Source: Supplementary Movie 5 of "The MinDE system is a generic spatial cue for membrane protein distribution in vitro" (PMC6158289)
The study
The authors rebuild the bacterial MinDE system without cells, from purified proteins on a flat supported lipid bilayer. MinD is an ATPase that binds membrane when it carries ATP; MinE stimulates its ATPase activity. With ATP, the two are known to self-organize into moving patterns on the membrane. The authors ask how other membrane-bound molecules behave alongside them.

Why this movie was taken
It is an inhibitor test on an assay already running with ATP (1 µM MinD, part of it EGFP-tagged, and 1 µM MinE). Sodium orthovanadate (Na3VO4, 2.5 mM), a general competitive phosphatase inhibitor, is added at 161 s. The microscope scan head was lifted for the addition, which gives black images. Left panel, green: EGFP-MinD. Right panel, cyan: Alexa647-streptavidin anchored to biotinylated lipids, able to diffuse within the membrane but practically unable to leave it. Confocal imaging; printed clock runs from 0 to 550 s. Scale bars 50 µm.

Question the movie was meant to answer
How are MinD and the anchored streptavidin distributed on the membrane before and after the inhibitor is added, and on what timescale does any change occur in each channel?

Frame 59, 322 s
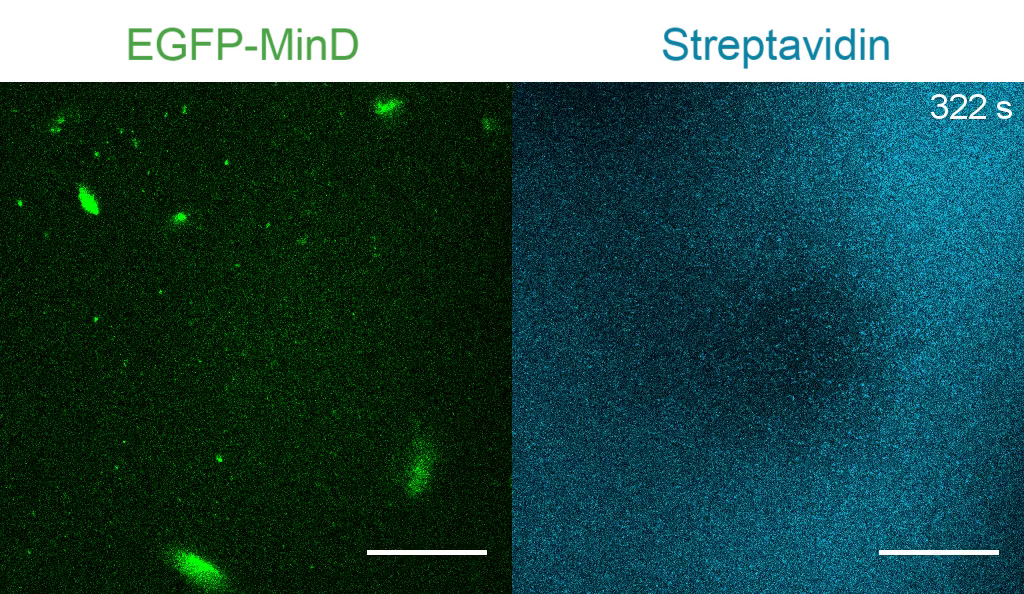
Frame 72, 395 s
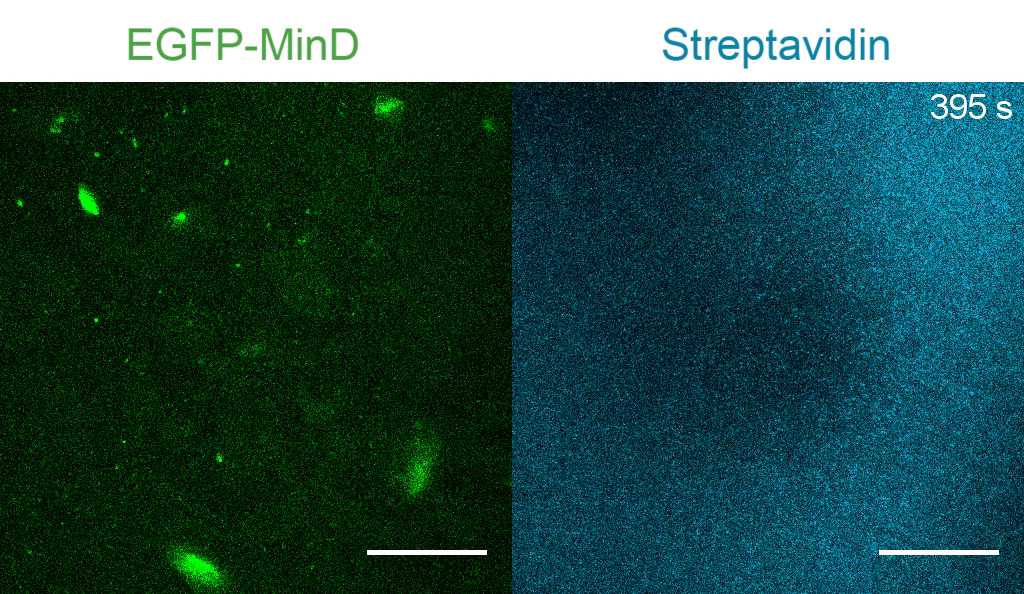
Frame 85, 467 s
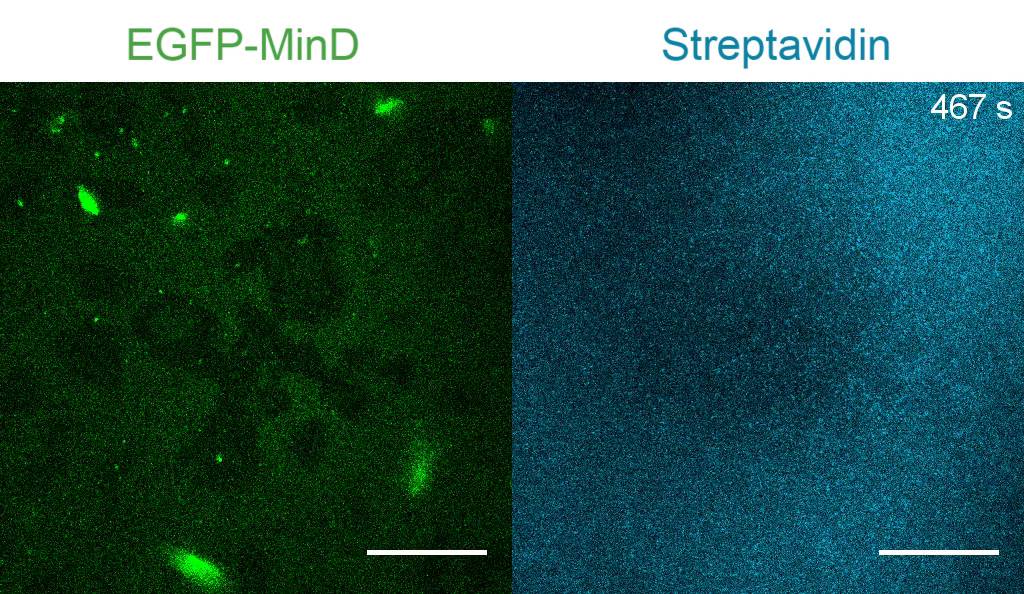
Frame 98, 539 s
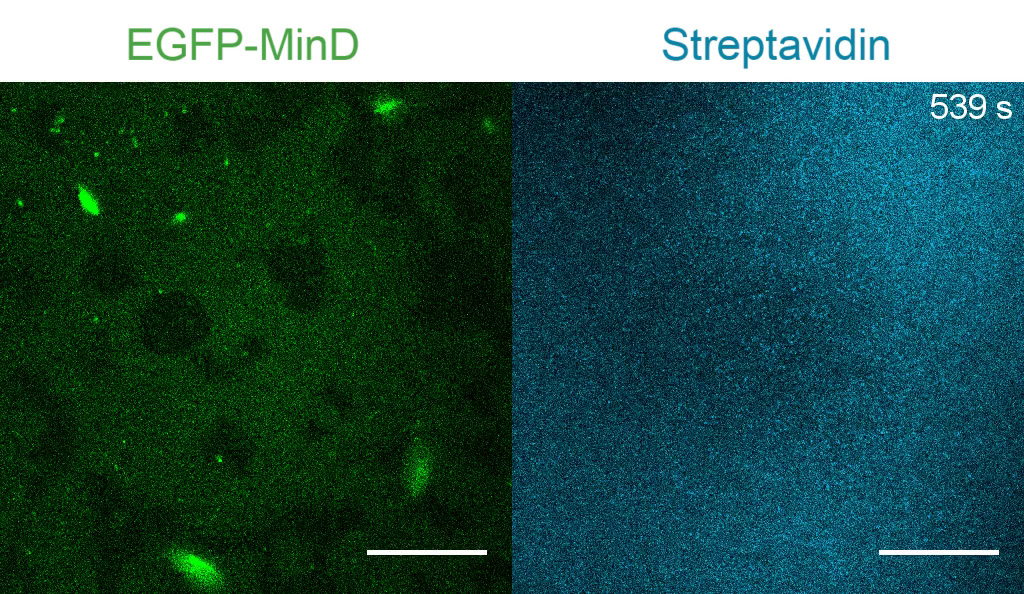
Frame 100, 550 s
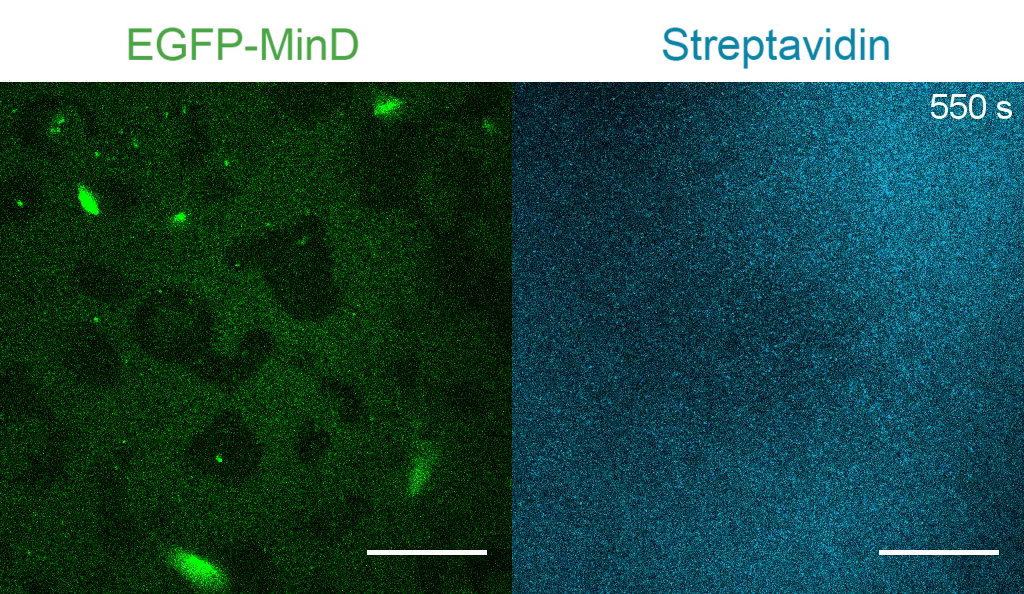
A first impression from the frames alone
MinD oscillation returns under vanadate at much lower density but with a similar period. Seen: faint MinD maxima near 345, 434 and about 520 s, each followed by release in rounded holes and then rebinding, about 85-90 s apart; the original spirals repeated every 95-100 s. Inference: membrane density falls several-fold while cycle time hardly changes, so a step that does not depend on peak MinD density may set the period. Recovery suggests partial inhibition, dilution of a local vanadate excess, a change in vanadate's chemical form, or relaxation of a pH or salt shock.

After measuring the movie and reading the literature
Min protein pulses return, faintly, after inhibitor
In one movie, after vanadate strips the bacterial protein MinD off an artificial membrane, MinD starts pulsing on and off again about three minutes later, at roughly a tenth to a fifth of its former brightness but with a similar rhythm (about 92-94 s against 100-104 s).

This is one movie of one vanadate addition, with no mock addition and no second vanadate movie. What caused MinD to return is untested, and only 15 of 936 places show two complete intervals afterwards.

MinD and MinE cycle on and off a membrane by spending ATP. The authors added vanadate to stop this and watch anchored streptavidin spread. The reader noticed that MinD does not stay off. That is right. MinD is almost gone by about 200 s, returns from about 230 s, and in the centre peaks at 344, 433 and 522 s. From the second pulse on it releases through sharp-edged holes that grow and refill from inside. Specks stay sharp and drift is 0.4 pixel or less, so haze or focus change cannot make this.

The rhythm is similar: 686 of 717 intervals fall within 75-115 s, and in 109 of 114 places measured both before and after, the two agree within 20%. Medians are 100 s before and 94 s after; fits give 104 and 92-94 s. A slight shortening is likely (74 of 114 places) but is one frame in size. Brightness peaks are only 7, 12 and 15-20% of before.

Some results cut against a stronger claim. The first pulse is barely above the blank stretch. Smooth random noise yields as many minima, though only 34% of its intervals fall in that range. The streptavidin channel does not give clean support: its correlation with MinD is stronger at other time shifts than at zero.

The interpretation is partly supported. Pulses grew while the two central intervals both stayed 89 s, so the period is not simply proportional to bound MinD. A special density-independent step is not needed: near onset linear stability gives the period, as stated for Min patterns in cells.

Recovery may reflect relaxation of a concentrated pH 10 bolus; Methods describe no mixing. I put that at 50%. Sustained partial inhibition and vanadate chemistry remain open. The returning holes resemble start-up in both control movies, whose periods by the same method differ.

The text and caption report only detachment, but Figure 3e plots the bumps, bands and holes; Supplementary Figure 8c barely shows them. So the return is in print, uncommented. What is left is the period comparison. Searches found no vanadate study of Min oscillation, and similar pulses are known as initial transients.

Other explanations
1. Sustained partial inhibition at 2.5 mM, fewer active MinD, similar clock (25%). For: weak pulses; a higher effective MinE:MinD ratio should shorten the period (simulations) and 74 of 114 paired tiles are shorter. Against: signal is still rising, not settled. Alive.
2. Vanadate changing chemical form or complexing (15%). Plausible; untested.
3. Focus drift, haze or bleaching (<2%). Against: local, sharp-edged, out-of-phase holes; stable specks.
4. Smooth random fluctuation mistaken for a period (about 5%). For: AR1 noise yields as many minima. Against: only 34% of its intervals fall in 75-115 s, against 686 of 717; and the holes are visible structures.
5. Pipetting disturbance alone (about 5%). Against: spiral still in place at 172 s, then fades everywhere. No mock addition exists.
6. Streptavidin-poor membrane seeding the pulses (<5%): correlation only -0.12 and -0.28 after illumination is regressed out.

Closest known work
Nearest: PMC6158289, the source (opened): Fig. 3e already plots the return, without comment. What is left as new is the period comparison and the growth of the pulses.
PMC12263437 (opened, passages): Min patterns in cells. Simulated period rises with MinD and falls with MinE, with less clear trends in experiment; wavelength nearly constant over tenfold concentrations; supercritical onset. Same: timing robust to amount. Differs: in cells, by expression level, no inhibitor.
PMC8175580 (opened, passages): in vitro homogeneous oscillations set by bulk height, and notes similar ones as initial transients. Differs: no inhibitor or recovery.
PMC5473585 (opened, passages): MinE amount and mutants change wavelength and velocity in vitro. Differs: no inhibitor.
PMC8155659 (opened, passages): standing waves from tighter-binding MinD. Differs in cause.
PMC2749335 (abstract only): calcium or magnesium transiently lengthens the MinD period in cells.
Nine searches of open-access titles and abstracts gave no paper on vanadate and Min oscillation; paywalled work was not reachable.

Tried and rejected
Focus, drift and saturation as the source. White noise (0 intervals) and AR1 noise (723 intervals, wrong spacing). Streptavidin exclusion as independent proof: withdrawn, because the strongest correlations are at other lags. Streptavidin gap as seed: weak. Spatial memory of the old MinD map (0.63 with flat image regressed out): not separable from illumination shape, not claimed. Field-wide synchrony: order value never above 0.31 before or after. Raw 2.6-fold swing increase: replaced by detrended values because the first cycle is near the blank level. Peak-to-peak intervals failed on the short pre-addition record; minima used. Claim that late streptavidin spreading is not passive: withdrawn as untested.

